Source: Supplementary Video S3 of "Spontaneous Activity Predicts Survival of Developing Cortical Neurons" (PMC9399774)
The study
The authors grow primary cortical neurons from newborn (postnatal day 0) C57BL/6 mice on glass microelectrode arrays, follow the same neurons at days in vitro (DIV) 9, 12 and 15 with calcium imaging and electrical recording, and ask how spontaneous activity relates to whether individual neurons live or die.

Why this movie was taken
It is an example calcium recording from the last time point, DIV 15; no drug treatment is indicated. Neurons were transduced at DIV 1 with an AAV carrying the calcium indicator GCaMP6s (green, brighter when calcium rises) and a red nuclear tag, which is not shown here. Single panel, widefield, 10x objective, sampled at 2 Hz; the printed clock runs from 0.0 to 299.5 s. The regularly spaced dark discs are electrode tips (30 µm across, 100 µm centre to centre). Scale bar 100 µm. A title text overlies the first frame.

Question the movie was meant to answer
What spontaneous calcium activity, if any, do the neurons show at this age, in which cells, and how is it arranged in time across the field?

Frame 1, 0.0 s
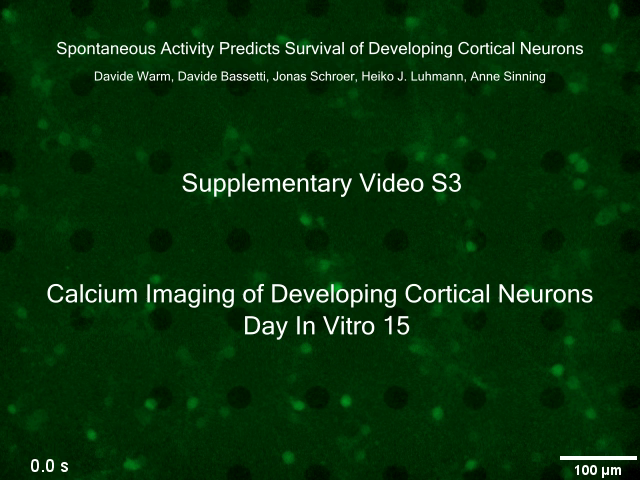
These are cortical neurons from newborn mice, two weeks into rebuilding a network on a glass electrode array. The cells expressing GCaMP6s appear as scattered somata, some in loose clusters among the electrode tips, while their neurites barely rise above a diffuse haze. Unlabelled neurons and glia may lie between them.

When such a neuron fires, voltage-gated calcium channels open, with NMDA receptors adding calcium during synaptic drive; pumps and exchangers then clear it. GCaMP6s reports this load with a slow decay, so at 2 Hz a burst of spikes appears as one transient lasting seconds, and single spikes may go unseen. In other cortical cultures of this age, recurrent glutamatergic synapses commonly recruit many neurons into network bursts, which maturing GABAergic inhibition helps limit. Activity also supports survival, partly through calcium-dependent gene expression and neurotrophins. The recording tests which cells are active, and whether they fire alone or together.

At the start, the network looks mostly quiet: most somata are dim, and no field-wide calcium rise is evident. A few brighter somata, such as two near the lower electrodes, could be active, but could equally carry more indicator or have higher resting calcium. One frame cannot separate these; changes within the same cell will.

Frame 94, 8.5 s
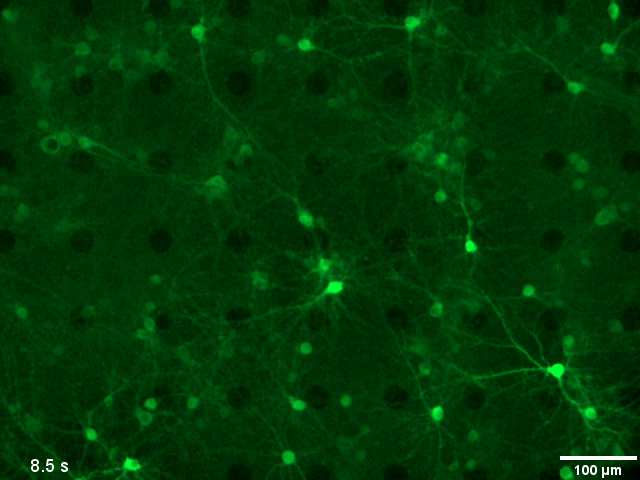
The network makes two attempts at a burst within these 8.5 s, the first small, the second shared across the field. After quiet up to 1.5 s, a minority of neurons raise their calcium together by 2.5-3.0 s, dendrites included: the central pair, a lower-right neuron and its neighbour, one at the top and one right of centre. This volley fails to spread: its arbors fade from 4.0 s, while the somata clear only partly. By 8.5 s many widely separated neurons have raised their calcium, and a mesh of fine neurites stands out. Other somata barely change, which argues against a change in illumination. Recurrent glutamatergic excitation probably recruits the participants; spikes spreading into dendrites and NMDA-receptor entry would explain the lit arbors.

The early cells are bright again at 8.5 s, so they may be a more excitable group that ignites bursts. Leftover calcium in their terminals could have helped the second attempt, or enough synapses simply released together; their lead alone cannot show which.

Of the two bright somata flagged earlier near the lower electrodes, one rises only modestly and the other hardly changes, so the latter's brightness probably reflects indicator level or resting calcium.

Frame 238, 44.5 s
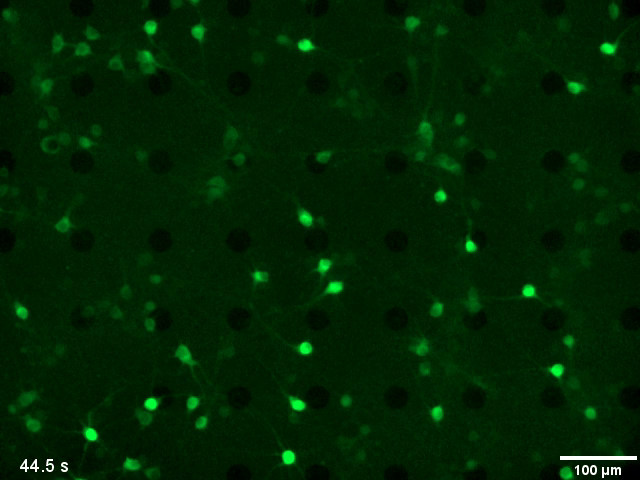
The network fires a train of bursts, one roughly every 3 s, rather than one sustained discharge. After the first broad burst, brightest at 9.0-10.5 s, dendrites and fine neurites go dark by 11.5-12.0 s over loaded somata, then relight by 13.0-13.5 s. They keep brightening and dimming after that, with clear relightings near 22, 25, 32.5, 37 and 41.5 s. Somatic calcium and GCaMP6s decay too slowly to follow, so many somata stay bright throughout.

The train also recruits new members: many somata dim at 8.5 s load in the next few bursts, the lower-left cell with paired dendrites is lit by 19-20.5 s, and several upper-left neurons by 25.5 s. Some apparent non-participants were simply late.

The arbors light less strongly as the train proceeds, and by 44.5 s they are nearly dark, the deepest pause since 12.0 s. Accumulating synaptic depression, calcium-activated potassium currents or inhibition could weaken the bursts; the movie cannot distinguish them. In other cortical cultures, with GABA-A receptors blocked, bursts also come in series separated by long silences, modelled as facilitation against synaptic depression and slower adaptation (PMC3795681). Thin processes clear first, having more membrane per volume.

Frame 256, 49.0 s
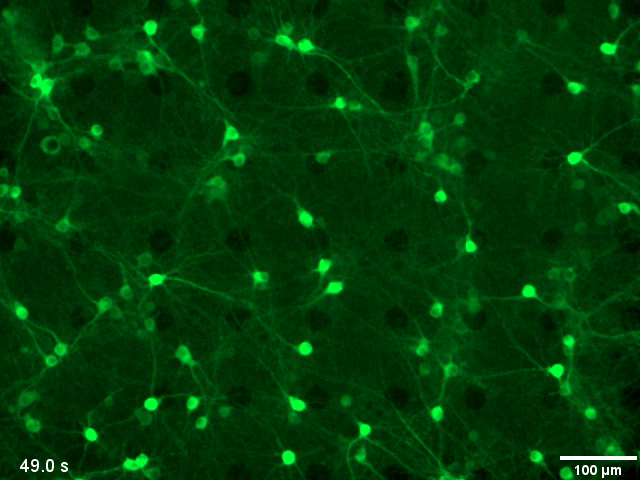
The network's burst train continues, and then a different set of neurons takes over. At 46.0 s dendrites and fine neurites brighten around neurons whose somata are still loaded, fade by 46.5-47.5 s and partly relight at 48.0 s, so the dark arbors at 44.5 s were another pause between bursts.

Between 48.0 and 49.0 s a much larger burst recruits many neurons that took little or no part in the train: a cell left of centre with long radiating dendrites, left-edge cells, one at the right with long processes, a lower-left pair and several along the bottom. An upper-left neuron responds at both 46.0 and 49.0 s, more strongly the second time, whereas a nearby one that brightened at 46.0 s is dimmer at 49.0 s. The bursts therefore share only some members.

Such rapid, scattered recruitment probably reflects recurrent synaptic excitation within a second group of cells. The central somata do not rise with it and begin to fade, so the train's cells may be depressed or inhibited just then, although their near-maximal signal could hide a small response.

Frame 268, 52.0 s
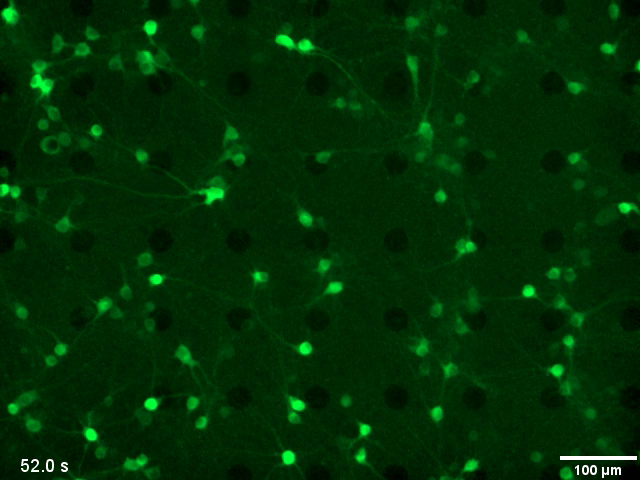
The second group's burst keeps recruiting for about another second, then dies away, and the central group falls quiet while it runs. Between 49.0 and 49.5 s a large, dim neuron left of centre fills with calcium along with its long dendrites, which give it a star shape. This is too fast to resolve direction and probably reflects spikes invading the arbor on top of strong synaptic drive. A small cell beside one of its dendrites is faint at 49.5 s and bright by 50.5 s, as is another near the upper-left cluster. Their delay could reflect longer synaptic routes or slower accumulation of signal; proximity does not prove a connection.

Meanwhile the upper central soma loses nearly half its signal and central dendrites go dark, the deepest drop since the train began. The second burst may inhibit these neurons, or merely coincide with a pause as their own synapses recover.

The right-hand neuron with long processes is fading by 51.0 s, and by 52.0 s most neurites are dark over loaded somata. The ring-shaped cell at left, with indicator excluded from its centre, was brightest in the first burst at 9.0-10.5 s; here it holds a modest rise that began by 48-49 s.

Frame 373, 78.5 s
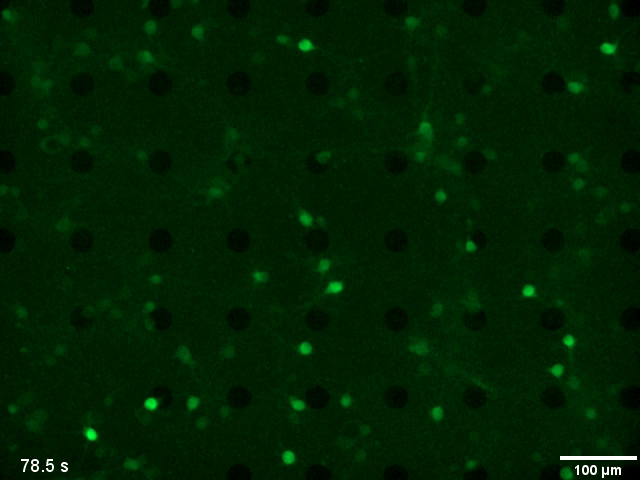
Both groups of neurons keep bursting, taking turns for about 15 s before the central one continues alone. The star-shaped neuron, upper-left cluster and left-edge cells relight by 53.5 s, with the central cells rising weakly in the same second. Central arbors are lit at 55.5 and 58.0 s, as the star-shaped neuron fades; at 61.0 s it fires again with its partners, and central somata dim while it does. A small soma beside one of its dendrites, bright at 52.0 s, stays dim, so it joins only some bursts.

By 62.5 s the central and lower-right neurons relight, and by 65.5 s the star-shaped neuron has lost most of its somatic and dendritic calcium. The central group goes on pulsing every few seconds to 77 s, ever more weakly. This turn-taking could come from inhibition between the groups, or from two rhythms with their own recovery times; the overlap near 53 s argues against strict exclusion.

By 78.5 s nearly all neurites are dark and most somata have dimmed, a deeper clearance than at 44.5 s. With weaker bursts, pumps and exchangers are catching up. The somata still bright may be clearing slowly, or carry more indicator.

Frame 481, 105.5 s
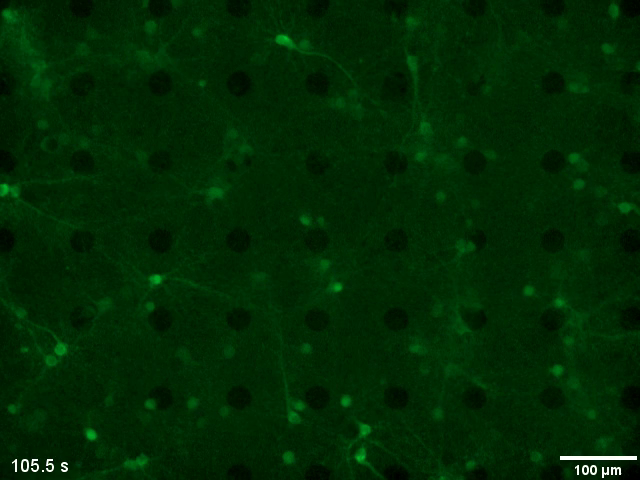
The network swaps one active set of neurons for another, with a real silence between them. The quiet at 78.5 s was only a gap between bursts: lower-left, central and lower-right neurons relight their dendrites at 80.0 s and pulse again near 83, 85, 87.5 and 92 s, mostly weakening. The lower-left cell with paired dendrites takes part to 87.5 s, and the central neuron's arbor is lit again at 92.0 s. By 96.5-101.0 s neurites are dark and most somata have dimmed, so much of their earlier brightness was accumulated calcium, not just high indicator expression.

By 105.5 s a new burst fills mainly neurons that were dim during that run, including cells at the left edge, a lower-left pair and two near the bottom, along with their dendrites. At the top, a neuron with a long process lights up while its neighbour, bright at 78.5 s, stays dim. Recently active cells are probably still held back by calcium-activated potassium currents or depressed synapses, while rested ones respond; separate subnetworks or inhibition could produce the same alternation.

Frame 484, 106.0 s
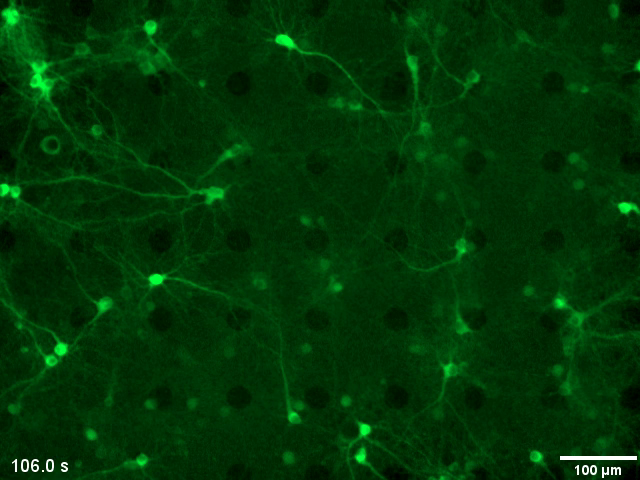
The burst caught at its onset at 105.5 s spreads across much of the network within half a second. The star-shaped neuron at left, which had dropped out by 65.5 s, rejoins with its long dendrites lit, and the upper-left cluster fires strongly with it. Neurons scattered through the right half also light up, including the one with long processes, so 105.5 s showed early members rather than the whole set. The left-edge neurons led the star-shaped cell. Their processes appear to meet its dendrites, but overlap does not prove a synapse.

Such fast, distant recruitment probably reflects spikes along axons driving recurrent glutamatergic synapses; calcium diffusing between cells would be far too slow. Several central and right-hand somata nevertheless stay dim or fade slightly, consistent with refractoriness, inhibition or weak input.

The ring-shaped cell, which was bright when the central group opened its train at 9-10.5 s, now brightens again around its dark centre, probably a nucleus that excludes indicator. It therefore responds when either set of neurons fires.

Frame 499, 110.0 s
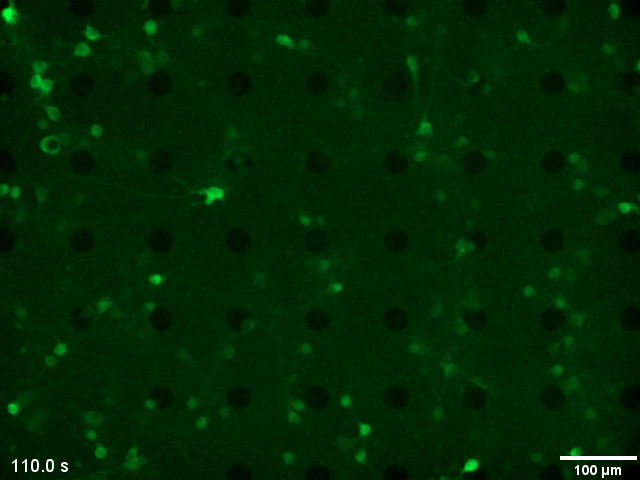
The burst gains a last wave of members and then ends across the network within about 4 s, consistent with one short volley of firing rather than the repeated bursts of the early train. By 107.0 s, late participants include small cells at the upper left and right, a lower-left soma and a strongly responding neuron at the bottom right. Many central somata still respond little.

The star-shaped neuron shows how calcium moves through its compartments: its dendrites were already lit at 106.0 s, while its soma is still rising then, is fully loaded by 107.0 s and stays so to about 109.0 s. Fine neurites are nearly dark by 108.5 s, thick dendrites last to about 109.0 s, and by 110.0 s only the soma and dendrite bases stay bright. Larger volumes per membrane area probably fill and clear more slowly, though continued firing could contribute.

The ring-shaped cell brightens further through 108.5-109.0 s as neighbours fade. This lag suggests unusually slow calcium handling or indirect activation, and its identity as a neuron remains uncertain.

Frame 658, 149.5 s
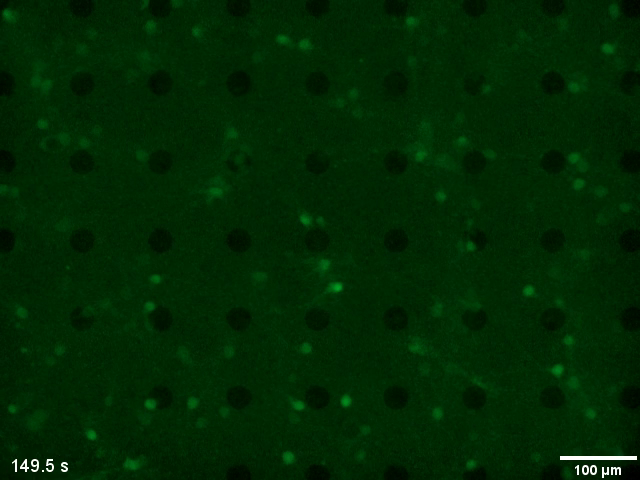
The left-hand group fires two more bursts, each weaker than the last, then the network falls into its longest quiet stretch so far. After the lull at 110.0 s, the upper-left cluster, star-shaped neuron and bottom cells relight at 112.0 s, and the bottom-right neuron and other late members follow by 113.0 s, much the order seen at 105.5-107 s. A third, smaller burst at 116.5-117.5 s relights the star-shaped neuron's dendrites and some left-edge and bottom cells, but no longer recruits the bottom-right neuron. Bursts shrinking at intervals of about 6 s fit synapses or excitability that recover only partly in between.

By 123.5 s the arbors are dark, and the star-shaped neuron, upper-left cluster and ring-shaped cell have fallen close to background, so their brightness was mainly calcium load, now pumped out. No group relights through 149.5 s. A diffuse, field-wide haze drifts slowly meanwhile, over electrodes and cells alike, so it does not report firing.

The somata that stay steadily bright, including several in the centre and along the bottom, probably show resting calcium or high indicator expression. Synapses may be refilling vesicles and adaptation currents fading.

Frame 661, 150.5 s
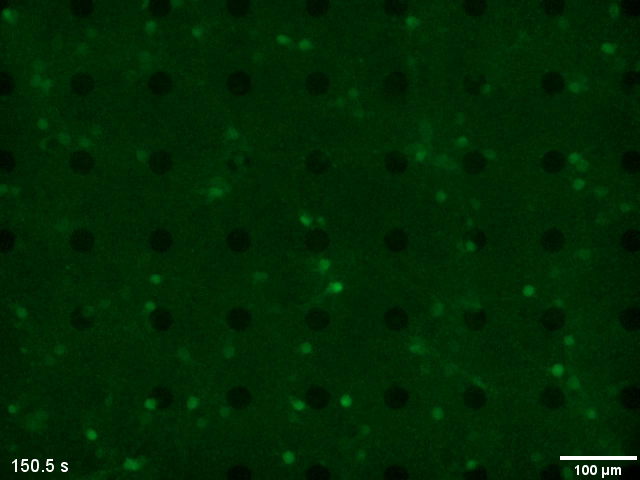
The network stays quiet: no soma or dendrite shows a calcium rise between 149.5 and 150.5 s that stands out from frame-to-frame flicker. The star-shaped neuron and upper-left cluster remain dim, and the brighter central, bottom and right-hand somata hold steady, as expected of resting calcium or indicator level rather than ongoing bursts. Sparse single spikes could still go undetected.

Earlier bursts spread across the field in half a second to a few seconds, so excitation is probably still below what recurrent synapses need to ignite one, although this short interval cannot tell whether a burst is building.

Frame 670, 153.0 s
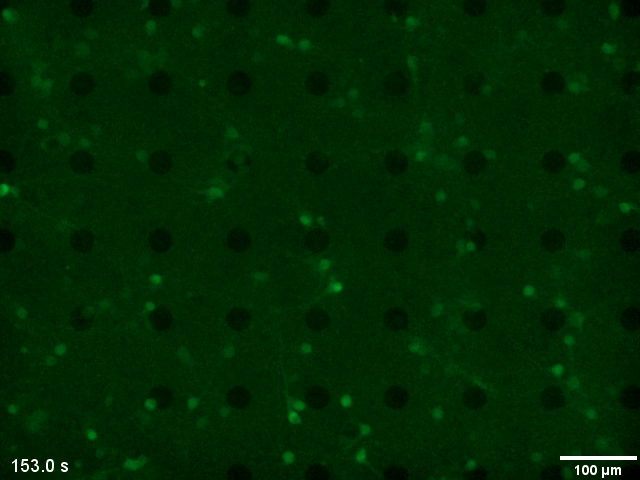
The network ends its long silence with a brief burst in a subset of neurons. By 151.5 s, left-edge, lower-left, bottom and right-hand neurons have loaded their dendrites, as has the top neuron with a long process. Many match the early members at 105.5 s, suggesting that an excitable or strongly interconnected group fires again. Their order of firing is unresolved.

This time recruitment stays limited: the star-shaped neuron and upper-left cluster brighten only modestly, the bottom-right neuron not at all, and many central somata change little despite nearly a minute of apparent rest. That weakens recent-activity refractoriness as the main reason they were spared at 105.5 s and favours weak input, inhibition or separate subnetworks. The left-hand group itself had rested for over 30 s, so a small burst after a long rest suggests that chance in release or inhibition helps set its size.

Dendrites already fade at 152.0 s and are mostly dark by 153.0 s, while several somata, notably at the left edge, retain calcium. Firing was therefore probably one short volley, followed by clearance, without sustained synaptic drive.

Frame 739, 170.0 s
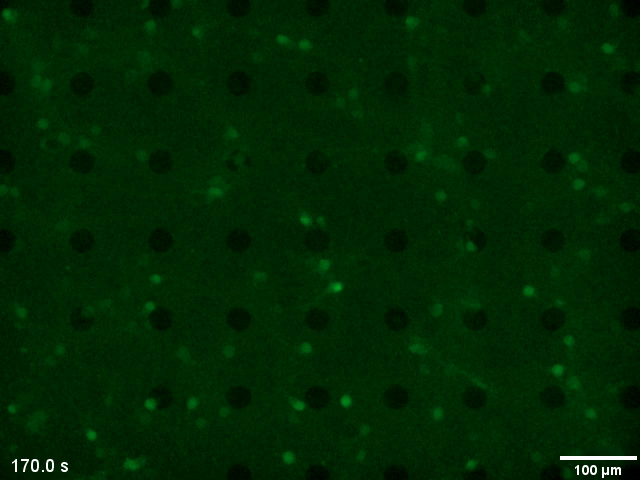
The network clears the calcium from its brief burst and falls silent again. Within about 3 s, by 156.0 s, the left-edge soma has dropped close to background, and the bottom neuron with a long vertical process and the right-edge soma have also dimmed. Pumps and exchangers probably cleared these cells quickly because one short volley loads far less calcium than the long early train, after which many somata stayed bright for longer.

From then to 170.0 s no group of neurons relights together. A repeat of the 151.5 s burst would probably have left loaded somata, though weaker firing could be missed. The silence again probably reflects synaptic recovery or too little spontaneous drive to ignite recurrent excitation.

The bright central and bottom-left somata and a lower-right process hold steady, favouring resting calcium or indicator level.

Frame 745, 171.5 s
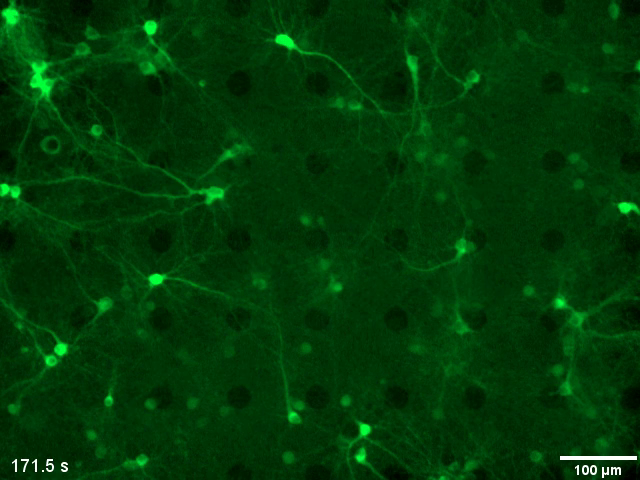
The network breaks its silence with a larger burst, and its order of recruitment resembles that at 105.5-106.0 s. By 171.0 s the left-edge cells, lower-left pair, top neuron and bottom cells have raised their calcium, while the star-shaped neuron's soma is still dim. Half a second later its soma and long dendrites are lit, and the upper-left cluster is much brighter. This repeated lag suggests that early members help drive the star-shaped cell through recurrent excitatory synapses, although different thresholds to shared input could also explain it.

The burst recruits more cells than at 151.5 s despite a shorter rest, so recovery time alone does not set burst size; variable synaptic release or inhibition may tip the outcome. Most central somata again fail to rise, strengthening the case for weak input, inhibition or separate subnetworks.

The ring-shaped cell brightens together with the star-shaped neuron, mostly between 171.0 and 171.5 s, as it did at 106.0 s. The small signal around it at 171.0 s could come from neurites and haze nearby.

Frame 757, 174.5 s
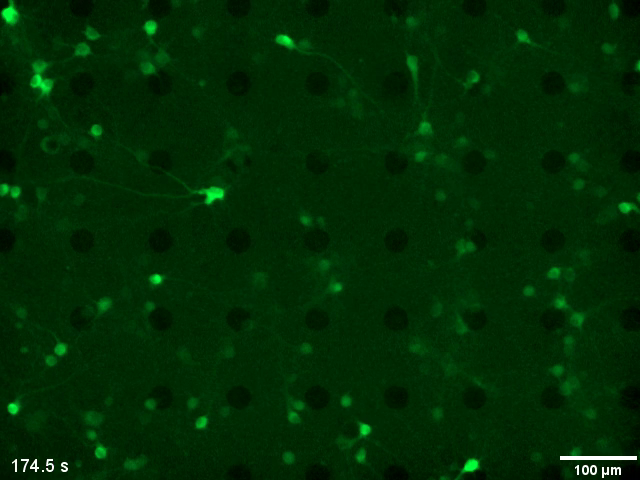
The network recruits a late group of neurons, then ends the burst. By 172.5 s the bottom-right neuron has filled its soma and fine dendrites, a small upper-right cell has lit up, and a lower-left soma is much brighter; another near the bottom follows by 173.0 s. Similar late members appeared at 107.0 s, so the sequence of early cells, star-shaped neuron and late cells now looks repeatable. Stable synaptic routes probably carry it, although differences in excitability could also set the order.

The star-shaped neuron's soma keeps loading after its dendrites are lit, as before. Across the field, neurites fade sharply between 173.0 and 174.0 s, while many somata and the star-shaped cell's thicker dendrites retain calcium at 174.5 s. Firing has probably mostly stopped, leaving pumps and exchangers to clear the load.

The ring-shaped cell now fades alongside its neighbours, which weakens the slow-calcium-handling explanation for its earlier late peak; variable input fits better.

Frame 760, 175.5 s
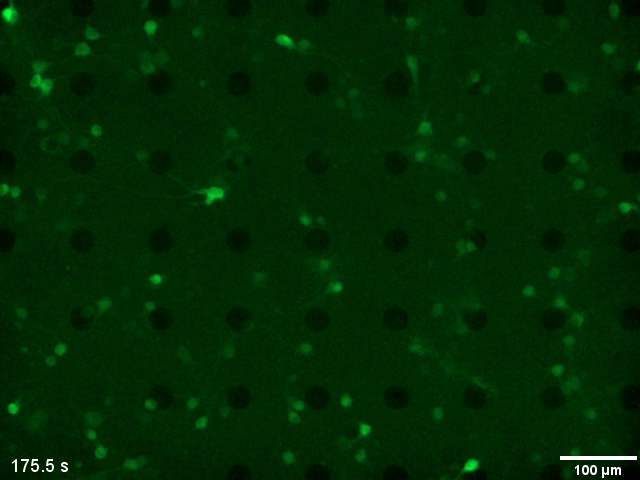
The network has stopped bursting and is clearing its calcium, with no cell showing a new rise that stands out from flicker. In the star-shaped neuron, the far dendrites go dark within this second while their bases stay faintly lit and the soma remains bright. This gradient is what tapering predicts: thin distal branches have more membrane, and so more pumps and exchangers, per volume. Calcium spreading from the loaded soma might also help keep the bases lit, and the indicator's own slow decay means true calcium probably fell sooner.

The top neuron's long process also disappears ahead of its soma, and the lower-left pair, left-edge cells and upper-left cluster dim. The bottom-right neuron stays bright with part of its process lit, as expected of a late recruit, though a larger load would look the same. Most central somata hold steady, so their brightness is probably baseline rather than calcium left by this burst.

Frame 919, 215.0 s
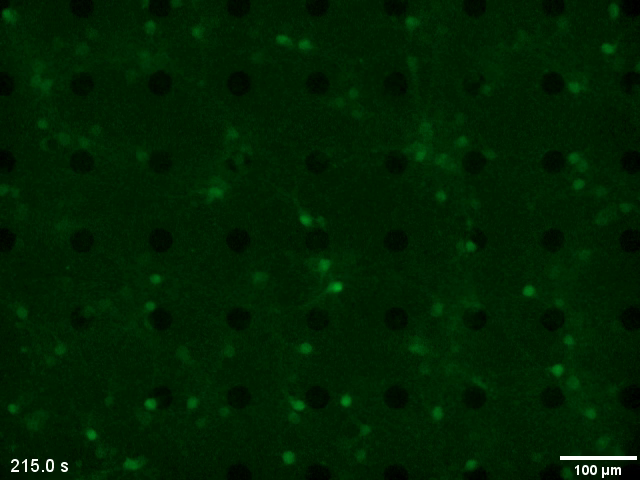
The network empties its calcium and then stays mostly quiet for about 40 s, apart from faint, local events. By 182.0 s the star-shaped neuron, upper-left cluster and left-edge cells have fallen to dim baselines, and the late-recruited bottom-right neuron is nearly dim too, slightly behind them as a late or large load would be. The star-shaped cell's dim baseline shows that its earlier glow was mostly calcium, whereas many central somata hold steady, again fitting baseline signal.

At 198.5 s and again at 209.0 s the top neuron with a long process, a cell left of centre and at least one bottom cell brighten slightly and fade within a few seconds. These are members of the left-hand group, so a few of its most excitable cells probably fired without igniting the rest, even after long rest.

At 215.0 s, fine processes stand out slightly more around a few central neurons and one near the bottom, and the star-shaped soma is marginally brighter. The rise is so small that it may be weak firing or only fluctuation. Recovered vesicles and relaxed adaptation currents evidently do not suffice by themselves to start a burst.

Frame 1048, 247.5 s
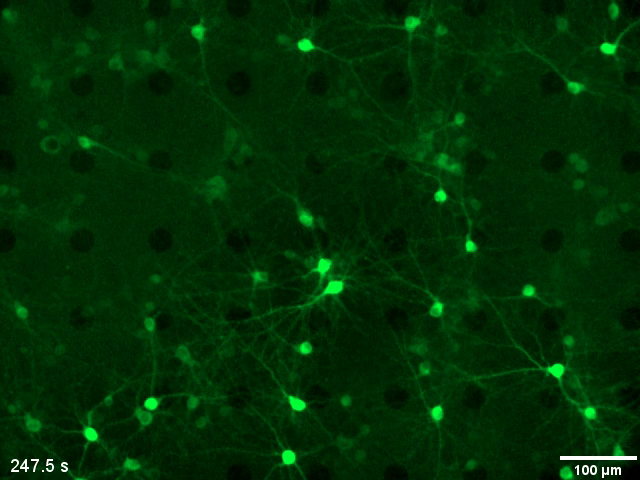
The network starts a new, long train of bursts through a different set of neurons from the bursts at 105-175 s. After 215.0 s the central pair and the lower-right neuron show only small, brief rises, as at 219.0, 223.5 and 226.5 s. By 230-231 s the central pair, the lower-right neuron and a cell right of centre rise together; bursts follow every 2-3 s, near 235, 237, 241.5 and 244.5 s, as lower-left, bottom and top neurons join. Neurites dim between them, at 243.0 and 246.0 s for instance, over somata that stay loaded. The burst by 247.5 s lights the central arbors and a wide mesh. Gradual growth suggests facilitation, or more cells reaching threshold, on top of uncleared calcium.

The star-shaped neuron, upper-left cluster and left-edge cells stay dim, although almost fully rested for over a minute. Central and lower-right cells also led at the start, which favours two partly separate subnetworks, or inhibition between them. The central cells' silence for over two minutes therefore no longer suggests generally weak input. The ring-shaped cell brightens without the star-shaped neuron, so it need not depend on it.

